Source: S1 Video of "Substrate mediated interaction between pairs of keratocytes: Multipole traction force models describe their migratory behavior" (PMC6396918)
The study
The authors culture epithelial keratocytes from the scales of molly fish (Poecilia sphenops), plate them on gelatin gels of two stiffnesses with fluorescent beads embedded in the top surface, and use traction force microscopy to study pairs of cells moving near each other. They also build theoretical models of the forces.

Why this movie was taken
It shows one cell pair on the softer gel (3.5% gelatin, about 1-2 kPa). It is a computed map, not a raw micrograph. The outlines are cell contours traced from light microscope images; the gray lines inside are the irregular mesh used for the calculation; the red arrows are the traction each cell applies to the gel, calculated from bead displacements, with longer arrows meaning stronger traction. Traction is set to zero outside the cells. Single panel; printed clock from 0 to 490 s, images every 10 s. In the matching figure, the lone red arrow at bottom left is 1000 N/m2 and the black bar is 10 µm; neither is labelled in the movie.

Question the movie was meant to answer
How do two keratocytes move when they share a soft gel, and how is the traction under each one distributed over time?

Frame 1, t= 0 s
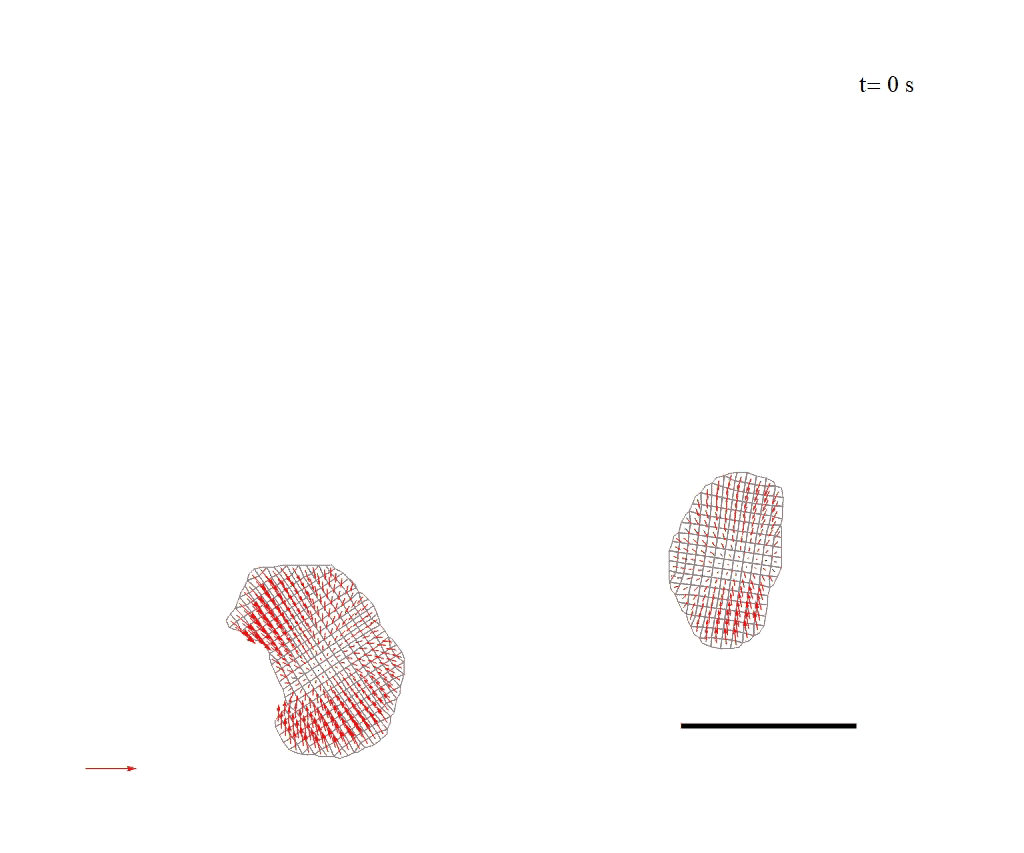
Two epithelial keratocytes, cells that crawl quickly and can close wounds in fish skin, share a soft gelatin gel that each deforms as it moves. In keratocytes generally, actin polymerization pushes out a broad lamellipodium, adhesions pass force to the substrate, and myosin II contracts the actin network, most strongly toward the rear and sides. That sideways contraction helps retract the rear and keep the fan shape. Because the gel is elastic, each cell's pull could in principle strain the gel beneath its neighbour, so the experiment asks whether movement and traction change as the cells come near each other.

At the start the cells are separate, with a gap of about 15 µm if the bar is 10 µm. The left cell is already polarized: its convex margin faces up toward the right and its concave rear lies opposite. It pinches the gel from both lateral wings, with arrows of up to several hundred N/m² pointing inward, while traction is weak along the front and near zero in the middle. The right cell is smaller and pulls more weakly, also inward from its two ends. Its rounded side faces the left cell, so the two are probably converging, but one frame cannot show motion.

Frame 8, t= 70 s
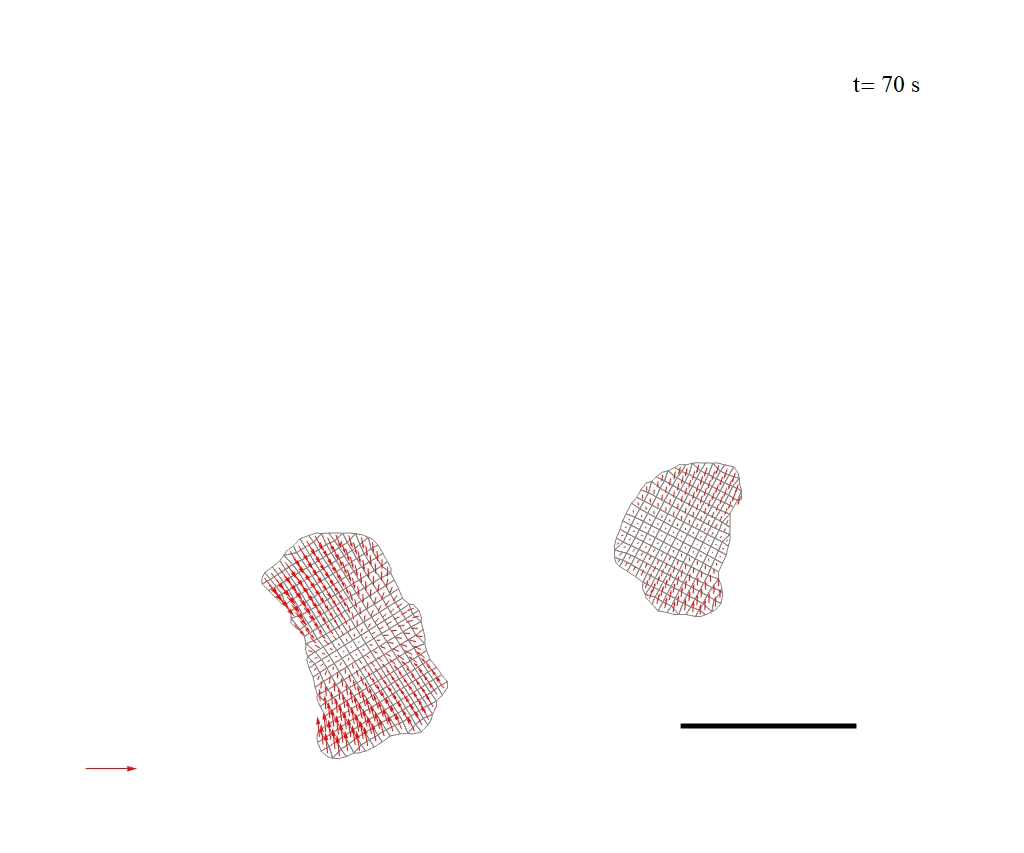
Both keratocytes are crawling, and their paths converge, as the first note guessed. The right cell advances about 3 µm and the left about 2 µm in 70 s, narrowing the gap to roughly 11-12 µm if the bar is 10 µm. Each front advances while the rear follows, probably through actin-driven protrusion coupled to myosin-assisted retraction.

The right cell becomes more fan-shaped, with a broad convex front and a flatter, notched rear. Traction in its lower wing rises and falls, strong at 10 and 40 s and weaker at 20 s and by 60-70 s, while that end shortens. Rear adhesions may be gripping and then slipping, but the left cell's wings dip in much the same images although the cells are more than 11 µm apart, so part of the fluctuation is probably shared measurement noise.

The left cell widens across its path and its rear concavity becomes shallower, yet it still pinches the gel inward from both wings. Neither cell redirects its traction clearly toward the other, so convergence alone does not show mechanical sensing through the gel.

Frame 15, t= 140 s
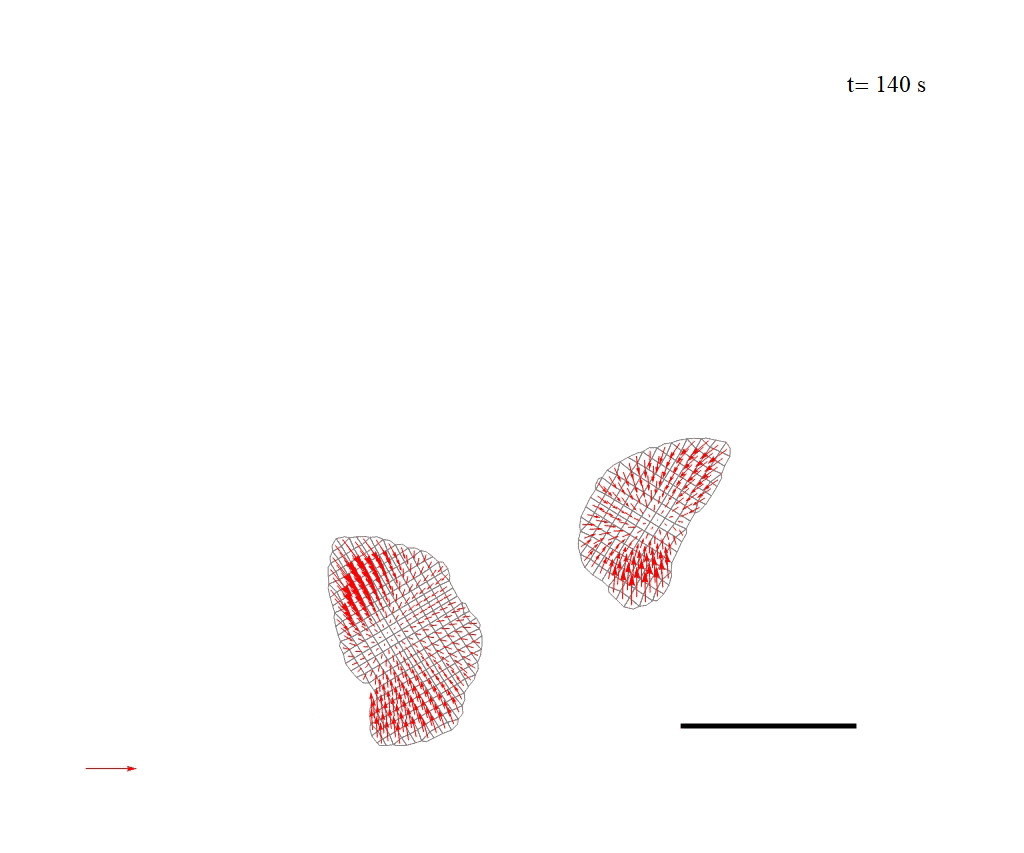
Both keratocytes keep converging, and the left cell now crawls by a front-first sequence. Its front bulges forward by about 1 µm between 70 and 90 s while its upper rear wing barely moves; that wing then comes forward by 2-3 µm from 100 to 140 s, and the traced cell area falls by about a tenth. Actin probably extends the lamellipodium while the rear adhesions hold, and myosin-assisted contraction then draws the wing in. Calculated traction in that wing jumps at 120 s; its sharpest peak then softens, but the wing as a whole keeps pulling hard to 140 s, so the adhesions seem to slip forward under load rather than let go.

The right cell advances more steadily. Its upper wing lags and draws out into a crescent tip, while its lower wing keeps up and pulls inward strongly. At both fronts, traction points rearward, the expected direction for flowing actin gripping the gel.

The gap shrinks to about 6-7 µm. Both cells' wing tractions jump together within one 10 s image at 120 s, when they are still about 8 µm apart, and stay high to 140 s. That could reflect coupling through the gel, but a shared change in focus or calculation could do the same.

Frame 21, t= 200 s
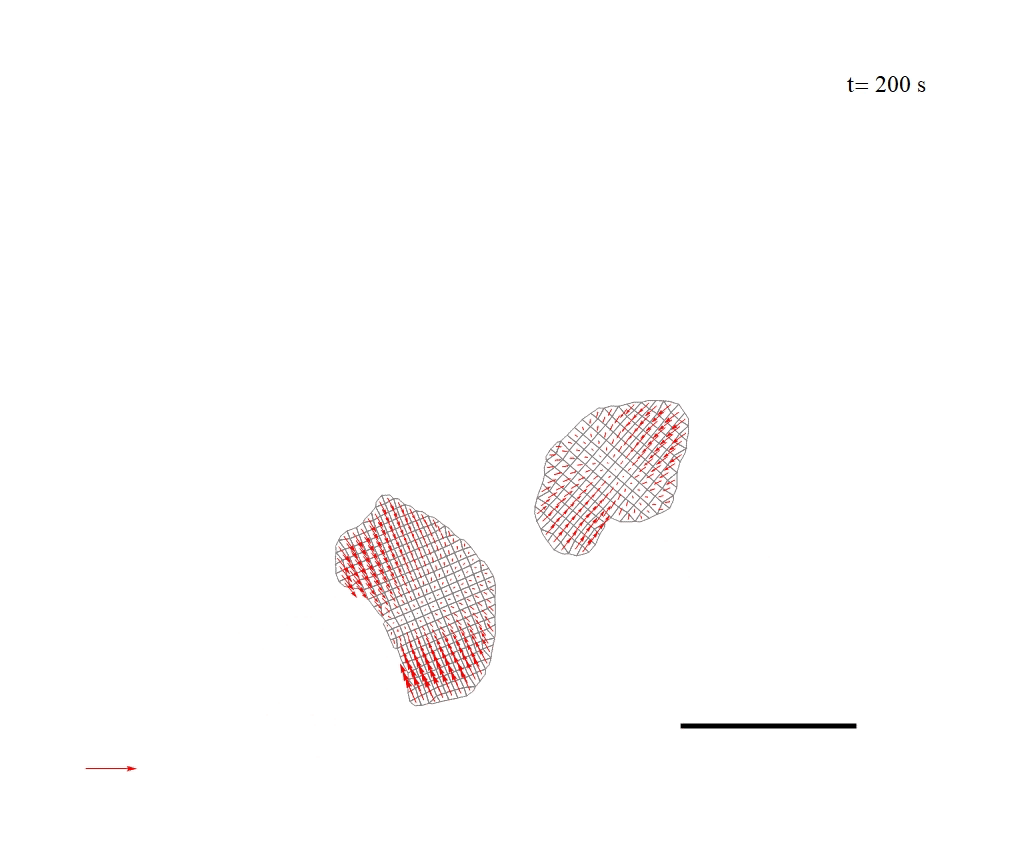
Both keratocytes have come closer while turning toward more oblique courses, which now cross at roughly 65-70° rather than nearly head-on. The gap falls to about 3.5 µm, without visible contact between the traced outlines.

The right cell appears to load and then release its lower rear. Inward traction concentrates beside a pointed tail at 170 s; by 180 s that tail is gone and the pull has dropped sharply. This fits myosin-driven contraction breaking or slipping adhesions. The cell's long axis tilts by about 15° during this change, leaving its lower wing nearest the neighbour, and its traction stays weaker.

The left cell holds its upper wing under strong traction through 170 s. That pull weakens at 180 s, then a new protrusion, probably actin-driven, extends beside the wing as the cell's middle rear advances into a concave margin.

The simultaneous drop revives the coupling question, but only the left cell's lower wing surges at 190 s, so the cells are not consistently synchronized.

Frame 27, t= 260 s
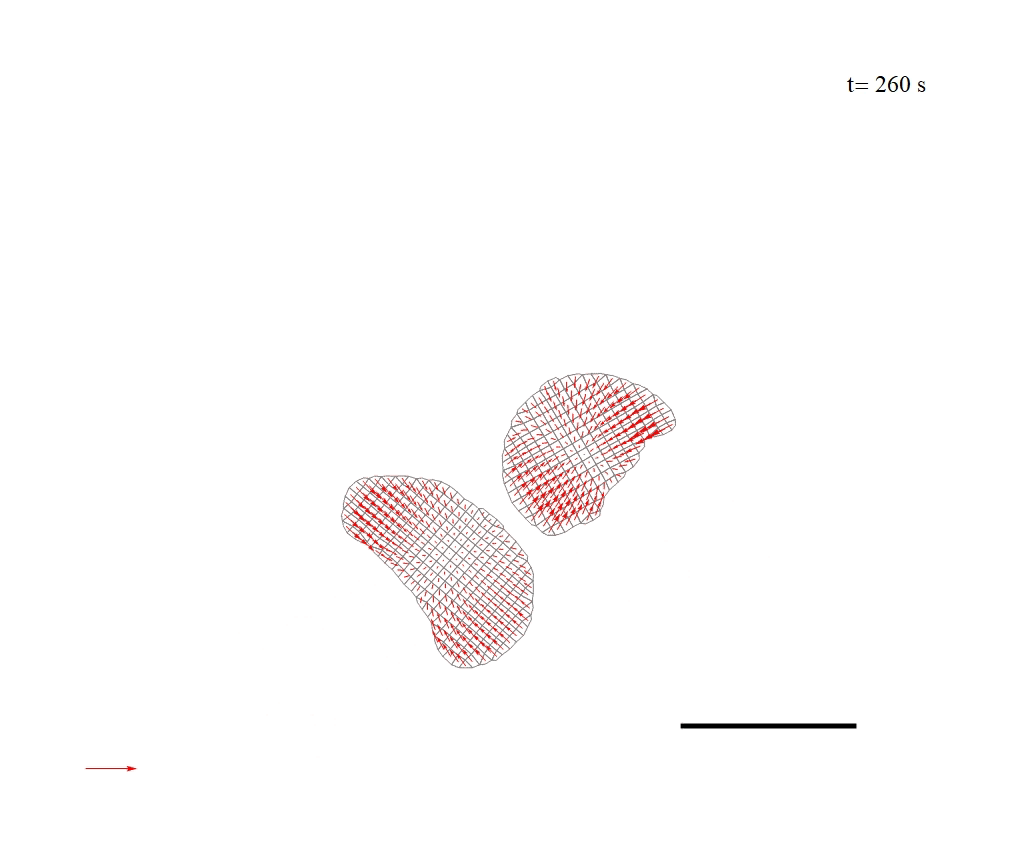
The two keratocytes are still on crossing courses, now nearly perpendicular, and come almost side by side, yet each keeps its own polarity. The left cell's front faces the right cell's lower wing while the right cell heads across it. The gap shrinks from about 3.5 to 1 µm, without visible contact between outlines.

The right cell retracts the rear lobe between its wings by about 220 s and becomes a crescent. Traction then builds in both wings, probably as myosin II contracts against adhesions that still hold.

The left cell concentrates its lower-wing pull at the rear corner at 210 s, then pulls less as that corner comes in; it loads again at 240-250 s and weakens by 260 s. This fits repeated grip and slip, and the cell turns slightly as that wing swings forward by about 3 µm.

Both cells weaken at 220 s, but at 260 s only the left's lower wing drops sharply. A shared artefact cannot easily explain that later change, and neither cell visibly turns away.

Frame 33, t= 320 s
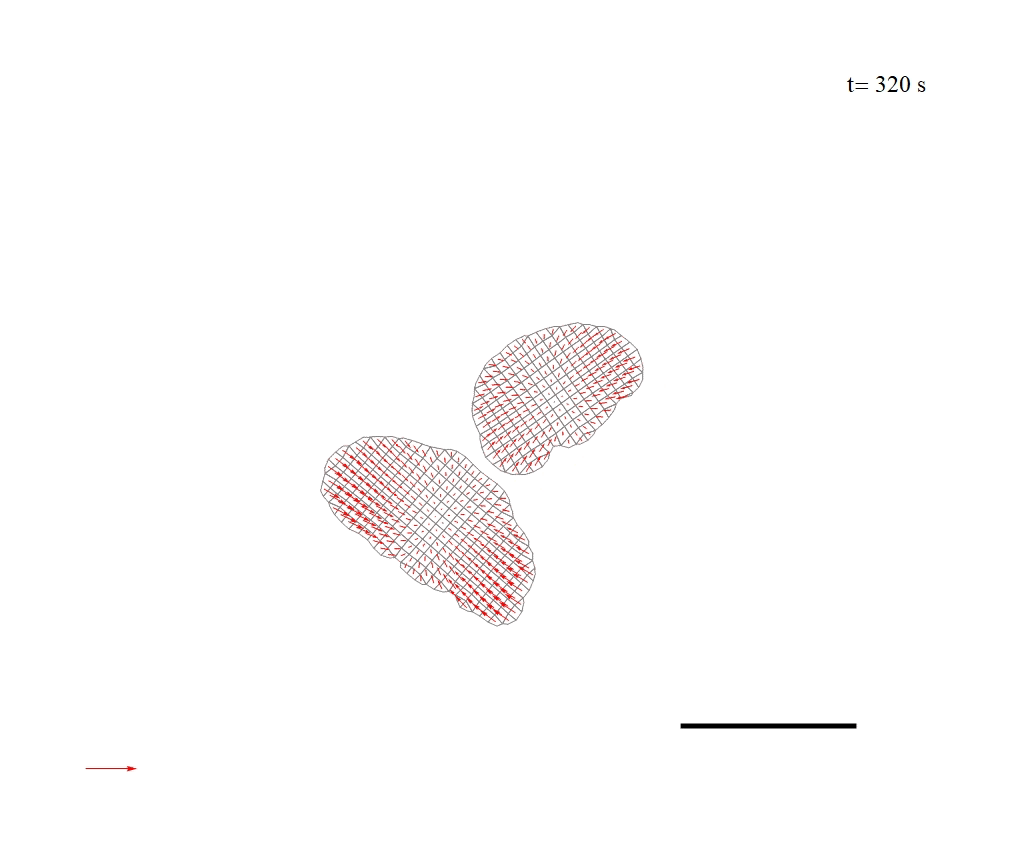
The left keratocyte turns off its crossing course onto one nearly parallel to its neighbour's. Its lower wing swings forward about 3 µm while its opposite wing extends outward and ahead. The front facing the neighbour hardly advances toward it until 310 s, and the rear concavity fills in. Faster forward movement of one wing could rotate the actin-driven front. The gap opens slightly to about 1.7 µm at 270-280 s and closes to about 0.7 µm at 320 s without visible outline contact, so avoidance through the gel or an untraced thin contact is possible but unproven.

The right cell also turns, though less, and slides past that front. Its neighbour-side rear draws in at 270 s as its long axis swings by nearly 20°. The same rear then extends a pulling tail at 300 s, which shortens at 310 s as traction falls almost to zero under the whole cell, then partly recovers. The left cell's traction hardly changes in that image, so adhesion release is a fair reading, although so complete a drop could include calculation error.

At 280 s all four wings surge inward for one image, and at 290 s all four fall below their earlier level. That could be coupled contraction, but a shared measurement error seems likelier.

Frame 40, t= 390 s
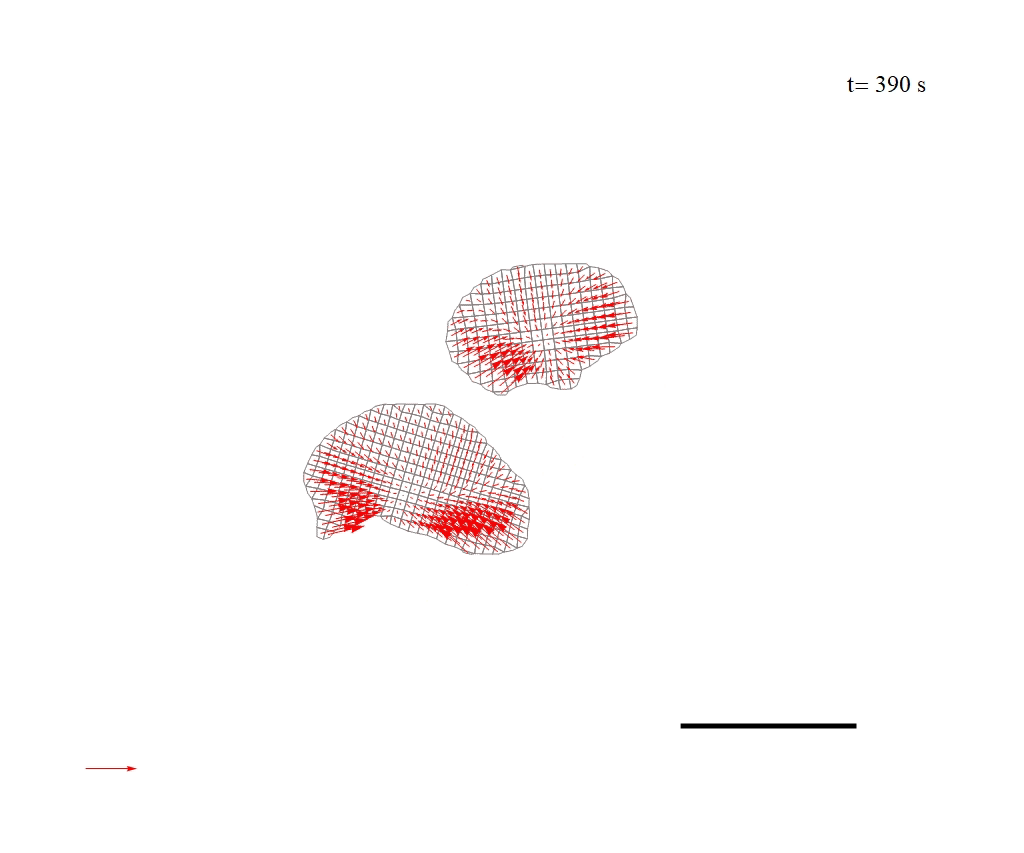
The two keratocytes now crawl almost parallel, with the right cell ahead and the left behind it, because both turn by bringing one wing forward faster than the other. In the left cell the lower wing advances about 4 µm. The opposite wing spreads outward by about 1 µm until 360 s and its outer edge then hardly moves, probably as an anchored pivot, although its rear corner draws in by 380 s and trails out again at 390 s. The left cell's dented front meanwhile fills into a convex lamellipodium, probably through actin polymerization, and at 350-370 s it comes within about 0.5 µm of the right cell's tail, the closest approach so far. The right cell's neighbour-side wing likewise outpaces its far wing.

Traction shifts from broad, weak wing pulls toward concentrated rear-corner pulls. The right cell loads beside a pointed tail at 370 s; by 380 s the tail has gone, traction falls, and the gap starts opening, to about 2 µm by 390 s. The left cell's lower tail also retracts after 380 s, yet its pinching grows stronger, so neighbouring adhesions probably keep holding. Both cells strengthen at 370 s but differ afterward. Mutual alignment through the gel remains unproven.

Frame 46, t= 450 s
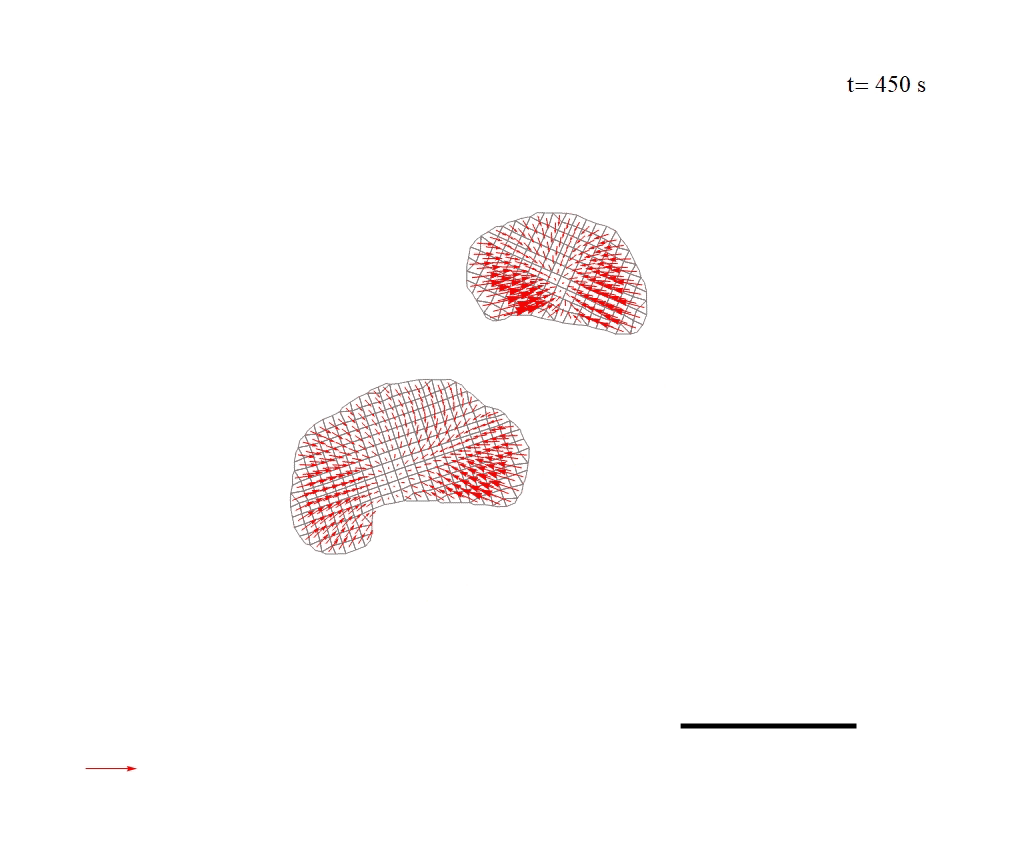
The two keratocytes separate and their courses begin to diverge, because each swings one wing past a nearly stationary one. The right cell's front advances about 3 µm and the left's only about 1.4 µm, widening the gap from 2 to about 4 µm.

The left cell's front stalls until 420 s, then protrudes, probably through actin assembly. Its far wing stays behind, likely still adherent, while its neighbour-side wing holds until 430 s and then jerks forward nearly 2 µm within 10 s. Traction there rises at 430-440 s and eases by 450 s, consistent with contraction pulling adhesions loose. The cell therefore turns away from its neighbour's course.

The right cell draws in its rear lobe by 420 s and its neighbour-side tail by 440 s, while its far rear corner barely moves. Traction surges in both wings as that tail retracts, so retraction need not lower traction, as in the left cell at 390 s and unlike the right cell at 180 and 380 s. Stronger myosin contraction against remaining adhesions is one explanation, but the left cell's traction rises in the same image, so a shared measurement change may contribute. Divergence argues against lasting mutual alignment.

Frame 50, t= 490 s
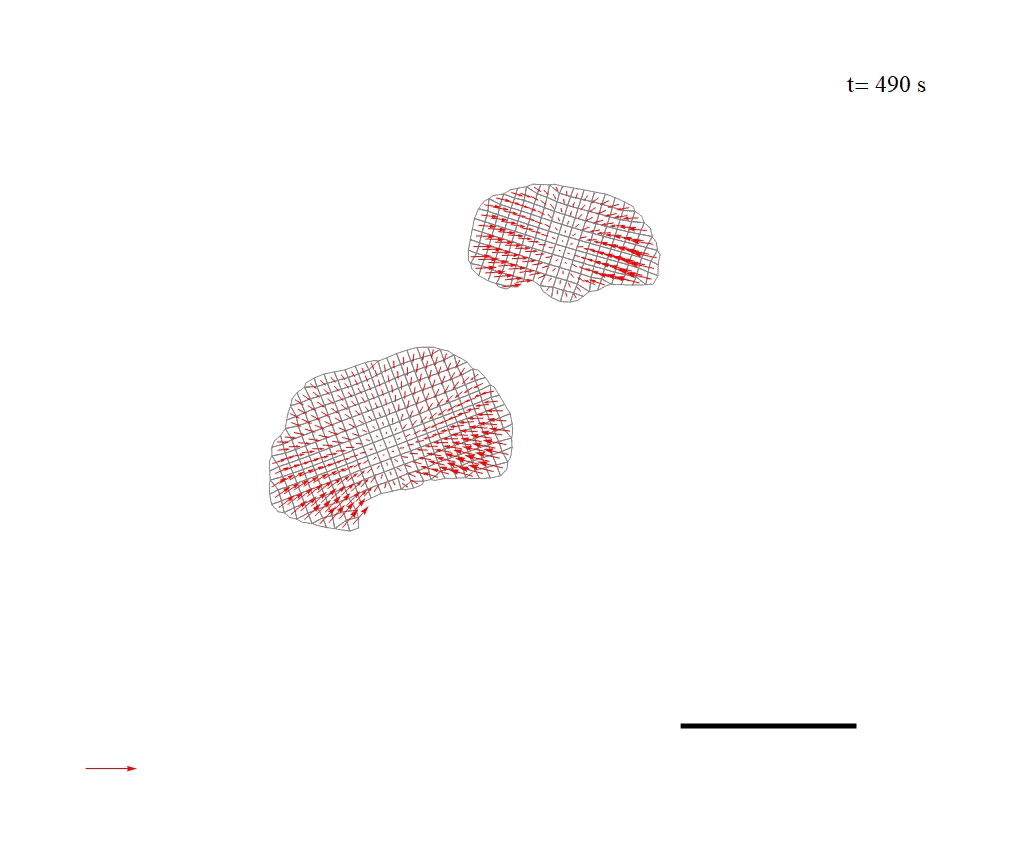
The right keratocyte frees the far rear corner that had anchored its turn, and swings back slightly toward a straight-ahead course. That corner barely moves through 470 s, then snaps forward nearly 2 µm by 480 s as traction falls in both wings, consistent with myosin-driven contraction breaking or slipping adhesions. Both wings then outrun the middle rear, leaving a lobe where the cell body probably trails.

The left cell contracts, then protrudes. Its far rear draws in while its front pauses at 460-470 s and its neighbour-side wing pulls hardest; as that pull eases, a new lamellipodium, probably actin-driven, bulges beside the far wing at 480 s. The front keeps advancing while the far tail still grips, so the traced area grows from about 82 to 99 µm² in 20 s.

With both fronts advancing about 1.7 µm, the gap varies between about 3 and 4.5 µm and ends at 4.5 µm, so the separation in the last note has slowed. Both cells pull harder at 470 s and weaken at 480 s. Joint steps like these also occurred at 20 s, when the cells were about 14 µm apart, which favours shared measurement error over coupling. Throughout, each chiefly pinches its own patch of gel, wing against wing.

